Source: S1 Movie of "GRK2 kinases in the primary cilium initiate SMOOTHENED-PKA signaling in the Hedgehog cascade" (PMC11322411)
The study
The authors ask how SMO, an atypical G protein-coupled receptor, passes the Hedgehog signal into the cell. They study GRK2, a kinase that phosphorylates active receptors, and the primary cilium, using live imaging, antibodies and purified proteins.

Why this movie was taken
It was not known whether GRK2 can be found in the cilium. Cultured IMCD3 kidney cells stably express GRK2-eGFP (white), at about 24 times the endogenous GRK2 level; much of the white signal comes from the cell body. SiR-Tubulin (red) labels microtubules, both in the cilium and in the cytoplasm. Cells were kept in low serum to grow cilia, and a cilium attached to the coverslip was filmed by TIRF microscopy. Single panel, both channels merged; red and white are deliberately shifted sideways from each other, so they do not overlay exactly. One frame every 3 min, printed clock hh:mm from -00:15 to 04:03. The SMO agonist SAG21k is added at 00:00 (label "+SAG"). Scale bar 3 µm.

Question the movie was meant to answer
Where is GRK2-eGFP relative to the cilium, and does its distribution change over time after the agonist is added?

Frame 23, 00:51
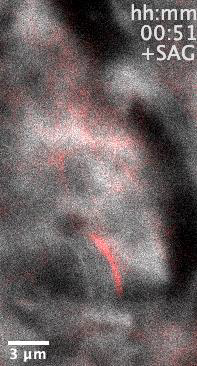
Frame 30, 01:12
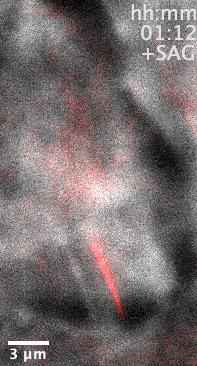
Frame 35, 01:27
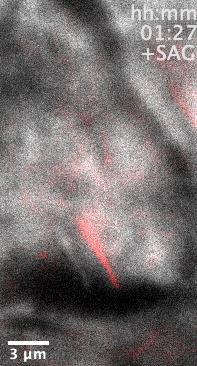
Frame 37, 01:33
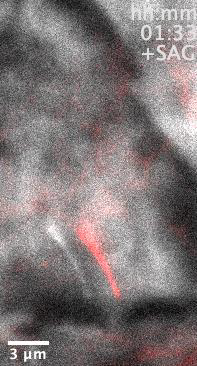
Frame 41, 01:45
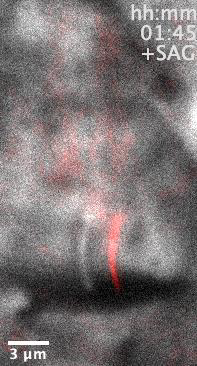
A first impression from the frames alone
Ciliary GRK2 seems to rise in two steps, about 42 and 90 minutes after agonist, rather than as one smooth climb. Seen: only a trace is visible to 00:39. A recognisable line appears at 00:42, stays at about one level to 01:27, then is stronger from 01:30 onward without a clear later rise. Established: GRK2 favours active receptors, and SMO builds up slowly in cilia. Inference: simple filling of a SMO pool would give one saturating curve. A plateau followed by a second rise could mean two docking modes, for example first a little resident or laterally delivered SMO and then a later SMO wave, or cooperative retention of GRK2. A contact or background change at 01:30 is the main rival explanation. This is one cilium in one overexpressing cell.

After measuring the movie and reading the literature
Kinase enters cilium; two-step rise not shown
In the one cilium filmed, the fluorescent kinase brightens over roughly 100 minutes after the drug, but the measurement is too noisy to show two separate steps, and a steady climb describes it at least as well in most tests.

First, the limits: this is one cilium in one overexpressing cell, with no vehicle arm, inhibitor, membrane marker or second movie. Whether steps depend on SMO could not be tested.

When SMO is switched on, GRK2 appears along the ciliary shaft. The first reader saw this as two steps, at about 42 and 90 minutes, and suggested two docking modes or two waves of SMO.

I traced the axoneme in the tubulin channel and read the GFP ridge at its fixed sideways offset, less the glow on either side. The rise is clear: ridge height averages 14 up to 39 min, 31 at 42-87 min and 44 at 90-135 min, against an off-cilium median of 7. A free two-step fit breaks at 42 and 84 min, and there is no trend within 0-39 min, both in the reader's favour.

The shape is not secured. Over -15 to 135 min a straight line fits best; the free two-step model is 10.7 BIC units worse. Steps fixed at the reader's times slightly beat a line in 5 of 9 comparisons and lose in 4, although chosen on the same movie. In four of five frames at 105-117 min the signal is back at the first level, before rising again at 120. Dividing by local background makes two steps win, but at 54 and 126 min.

To test the method I laid artificial ridges beside the cilium at 10 offsets. The free two-step model won in 1/10 for a smooth ramp, 7/10 for true 42/90 steps and 3/10 for a constant ridge. So it leans against steps here but cannot exclude them. A saturating curve is not favoured either.

Background is a live rival. Whole-field GFP rises from 100 to 111 at 42 min and from 120 to 131 at 90 min, and a dark gap under the tip improves visibility of the line (inference). But constant ridges rose only from 27 to 29 on average, so background does not make the whole rise.

The paper reports shaft recruitment in 79/150 cilia, latency 3-105 min (median 21) and hours of persistence, and warns that faint signal over the cell body limits timing (Fig 1; S1-S3). It plots no continuous trace. The nearest other paper opened, PMC4132089, shows slow SMO entry from about 25 min, without GRK2.

Conclusion: recruitment is confirmed and already published. Two-step kinetics are not established in this single cilium; I give true steps about one chance in ten.

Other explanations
1. Background or contact change contributes the steps (about 20%). For: whole-field GFP rises at the reader's times, 100 to 111 between frames 19 and 20 (42 min) and 120 to 131 between frames 35 and 36 (90 min); its mean goes from 92 (27-39 min) to 109 (42-54 min). My first draft wrongly said there was no such change. A dark gap opens under the tip by 01:21-01:27 and makes the line easier to see (effect on the eye is inference). A constant synthetic ridge read 14.1, 17.0, 21.6 in the three windows at one offset. Against: averaged over 10 offsets the constant ridge read 26.8, 28.9, 29.4, and at the three offsets farthest left it did not rise, so background cannot make the whole increase of about 30; field mean over 90-135 min (99.8) is below that of 42-87 min (114.5); detrended ridge does not track local background (rho 0.00) or red ridge (rho 0.07).
2. True two-step recruitment (about 10%). For: breaks at 42 and 84 min; jumps at 42 and 90. Against: free-model penalty 10.7, second level lost in 4 of 5 frames at 105-117 min, times move with normalisation.
3. Display scaling or saturation (about 5%). Clipping negligible. Auto-scaling of each frame cannot be excluded from the rendered file, and the field-mean jumps would fit it.

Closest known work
PMC11322411 (source, opened): same recruitment, latency and persistence; it gives no rise shape. PMC4132089 (opened passages): photoconverted SMO-mEos2 in SAG-treated NIH3T3 cilia, new SMO first detected around 25 min, slow exchange, 5 cilia; SMO not GRK2, and exchange rather than first filling. PMC13289941 (opened passages): GRK2/3-phosphorylated SMO and ciliary PKA; no GRK2 recruitment trace in the passages read. PMC2779247 (lateral SMO transport): not in the open collection, lead only. PMC3736543: abstract only. What is left as new: only an unproven step shape in one cilium.

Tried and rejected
Straight and path-following ridge measures give the same trend. Length-filtered frames (42 kept): ramp best, line +1.0, fixed steps +2.0, free two-step +8.2. Local-background and field-mean division move the breaks, and the two-step win under local-background division at 54/126 min coincides with background falling to 50-75 at 126-144 min. Early onset: ridge 15-18 at 0-39 min is above the off-cilium median but below its 95th percentile of 19; faint lines are visible at 24, 30 and 33 min, and one pre-agonist frame (-3 min) also reads 19.1 in the straight measure, so early signal is not interpretable. Lag-exponential fits did worse than a line by 3-9 units. Searches found no report of two-phase ciliary GRK2 or SMO kinetics; abstracts only, so not proof of absence.

